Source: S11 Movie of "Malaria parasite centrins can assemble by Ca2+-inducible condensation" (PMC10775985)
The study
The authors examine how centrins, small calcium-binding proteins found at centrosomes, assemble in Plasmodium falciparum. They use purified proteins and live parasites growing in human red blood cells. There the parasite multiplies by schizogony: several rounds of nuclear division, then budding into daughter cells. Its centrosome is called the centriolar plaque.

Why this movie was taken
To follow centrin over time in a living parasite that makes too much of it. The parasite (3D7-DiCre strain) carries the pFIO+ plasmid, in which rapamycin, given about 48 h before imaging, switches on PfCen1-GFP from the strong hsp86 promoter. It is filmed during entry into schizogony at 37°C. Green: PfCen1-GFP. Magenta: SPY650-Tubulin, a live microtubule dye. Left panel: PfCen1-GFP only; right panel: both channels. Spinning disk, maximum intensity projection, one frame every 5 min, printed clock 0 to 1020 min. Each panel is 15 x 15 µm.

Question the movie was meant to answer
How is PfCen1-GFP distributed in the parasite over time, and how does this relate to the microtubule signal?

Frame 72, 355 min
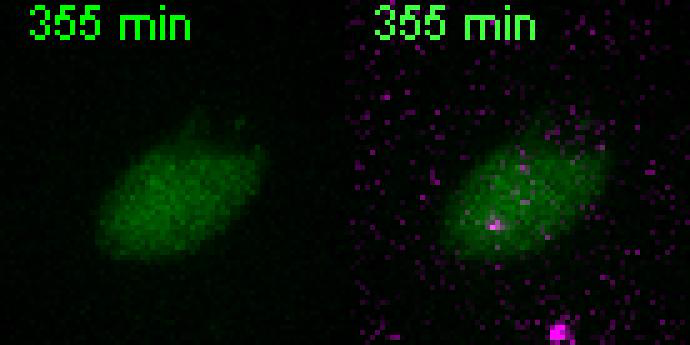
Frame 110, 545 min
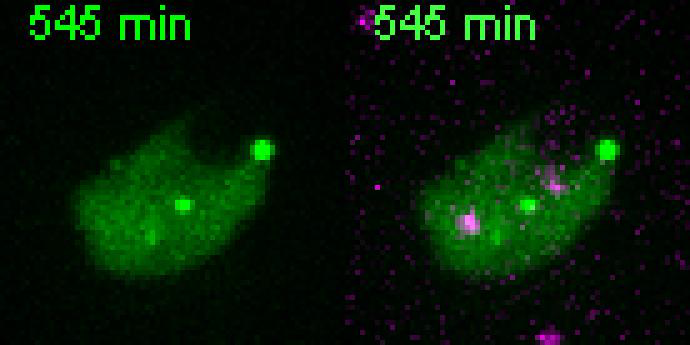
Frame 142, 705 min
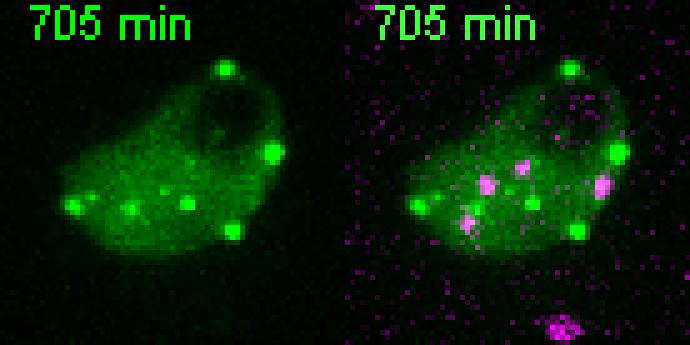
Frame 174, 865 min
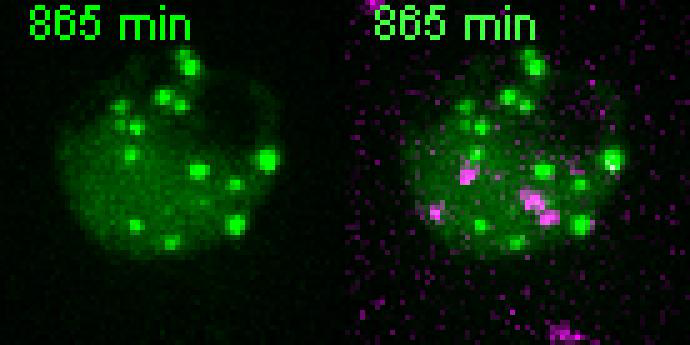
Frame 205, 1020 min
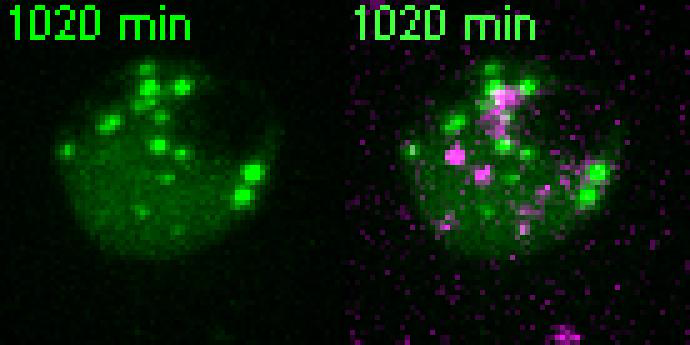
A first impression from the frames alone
Tubulin-channel signal appears on centrin foci only late. Seen: the bright flank focus carries almost no tubulin-channel signal from 440 to 860 min, then shows it repeatedly from about 880 min (whitened flank foci at 930, 960 and 990 min). By 960-1020 min about half of bright foci show it. The focus was equally bright earlier, which argues against simple GFP bleed-through. Inference: mature assemblies may recruit tubulin or bind the dye, or may begin to act as ectopic microtubule-organising sites. Spindles crowding above or below them would look the same in projection.

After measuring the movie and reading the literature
Microtubule signal joins large centrin spot late
In one malaria parasite making too much centrin, a large centrin spot at the cell's edge stayed apart from the microtubule signal for hours and then kept one within about 0.9 µm for the last two and a half hours (28 of 29 frames), most simply because a dividing nucleus had come to lie beside it.

This parasite was made to overproduce centrin, and large centrin spots formed away from its spindles. The first reader saw the spots take on microtubule signal only at the end and asked whether they begin to recruit tubulin. The file has no depth, DNA label or plaque marker, and there is no second late cell, so the cause cannot be tested here.

The change at the large flank spot is real. From 435 to about 815 min it carries almost no tubulin signal; it flickers from about 820 min, and from 880 min is above baseline in 27 of 29 frames. A tubulin peak lies within 0.9 µm of it in none of 24 frames at 655-770 min and in 28 of 29 frames from 880 min, where matched positions in the cell predict 28%.

For the other spots the story is weaker. Late in the movie about half of bright spots carry signal, but the whole cell is also brighter, and both the top cluster and the remaining spots beat matched cell pixels in only 12 of 18 frames. The remaining spots had already done so in 16 of 16 frames at 775-850 min. 'Only late' therefore describes the flank spot, not centrin spots in general.

Bleed-through is unlikely: the flank spot's area barely changes while its tubulin signal rises about sixfold, and very bright negative spots share the same frames. That it was equally bright before cannot be checked, because the display is clipped.

The simplest reading is a neighbour. The tubulin patch usually lies beside the spot, median 0.62 µm away and in a varying position. In movie S12, spots at spindles lie 0.29-0.66 µm from tubulin, while a detached bright spot has none in 5 of 5 frames. Tubulin peaks roughly double in number over the period. In normal parasites, plaques are tethered to the membrane, and 64 of 64 were forming spindles in early segmentation. A nucleus reaching the cell edge would give this picture, though that it is a nucleus is inferred.

Against this, overlap is nearly exact in some frames around 940-960 min, and a broad patch grows under a cluster of spots after 970 min. Recruitment, new cytoplasmic microtubules and a spindle at another depth remain possible.

The paper does not report the change: Fig 5D shows this same cell but stops at clock 740 min, and the text defines such spots as unassociated with spindles. Live pairing of centrin and spindle is known, as are ectopic centrin foci that nucleate microtubules in human cells. What is left is one spot in one cell, worth checking in the original z-stack.

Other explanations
1) Overlap in projection only, spindle at another depth: about 12%. For: no z information; in 172-187 the whole pattern is at chance. Against: flank pairing lasts 28 of 29 frames against 28% expected from in-plane matched positions. These nulls do not test depth.
2) Tubulin, polymer or dye recruited by centrin assemblies, or ectopic organising centres: about 8%. For: near coincidence in frames 189-193; GFP brightness and T weakly correlated across foci late (rho 0.22-0.43); diffuse patch at the top cluster. Against: offset patches; 14% of 123 very bright foci in frames 180-205 have T<20; the S12 detached focus negative in 5 of 5 frames. The correlation is compromised by clipping and the flank foci.
3) New cytoplasmic (subpellicular) microtubules at plaques near the final mitosis: about 8%. For: known to appear between outer plaque and membrane; peripheral location; diffuse top patch. Against: no budding seen by 1020 min. Untested without a polyglutamylation label.
4) Bleed-through, colour compression or growth of the focus: about 2%. Against: area nearly constant while T rises about sixfold; bright negative foci in the same frames; mean T-focus vector 0.06, -0.02 µm in 188-205, so no channel shift creates it. No GFP-only control.

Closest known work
Nearest: PMC8473725 (opened, passages): live PfCentrin1-GFP with SPY555-Tubulin; tubulin accumulates close to centrin as each spindle forms. Same pairing; differs in weaker expression and following the first divisions.
PMC10727503 (opened, passages): expansion atlas; membrane-tethered plaques, 64 of 64 with forming spindles in early segmentation, cytoplasmic microtubules between outer plaque and membrane near final mitosis. Accounts for late proximity; no ECCAs.
PMC7870141 (opened, passages): extra centrin foci in TRIM37-depleted human cells nucleate microtubules, about 40% do not. Ectopic centrin foci as organising centres, shown by regrowth; other organism and cause.
Search abstracts only: PMC10180636, PMC9419145.
Left as new: one long-separate, large centrin focus in one overexpressing cell later acquiring a tubulin neighbour.

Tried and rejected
A 2,000-draw rotation null overstated independence; replaced by a 33-angle scan. Time-lag shuffle: zero lag is highest in 188-205 (48.9 against 42-45 at ±1-2 frames), but the decline is shallow, so it adds little. GFP-T correlation across foci: clipped, driven by flank foci, not used. Focus-to-T below 0.45 µm rises only from 9% to 15%: adjacency, not coincidence. 'Only late' for all foci: rejected, since non-flank, non-top foci were tubulin-rich in 16 of 16 frames at 775-850 min. Brightness constancy: untestable.

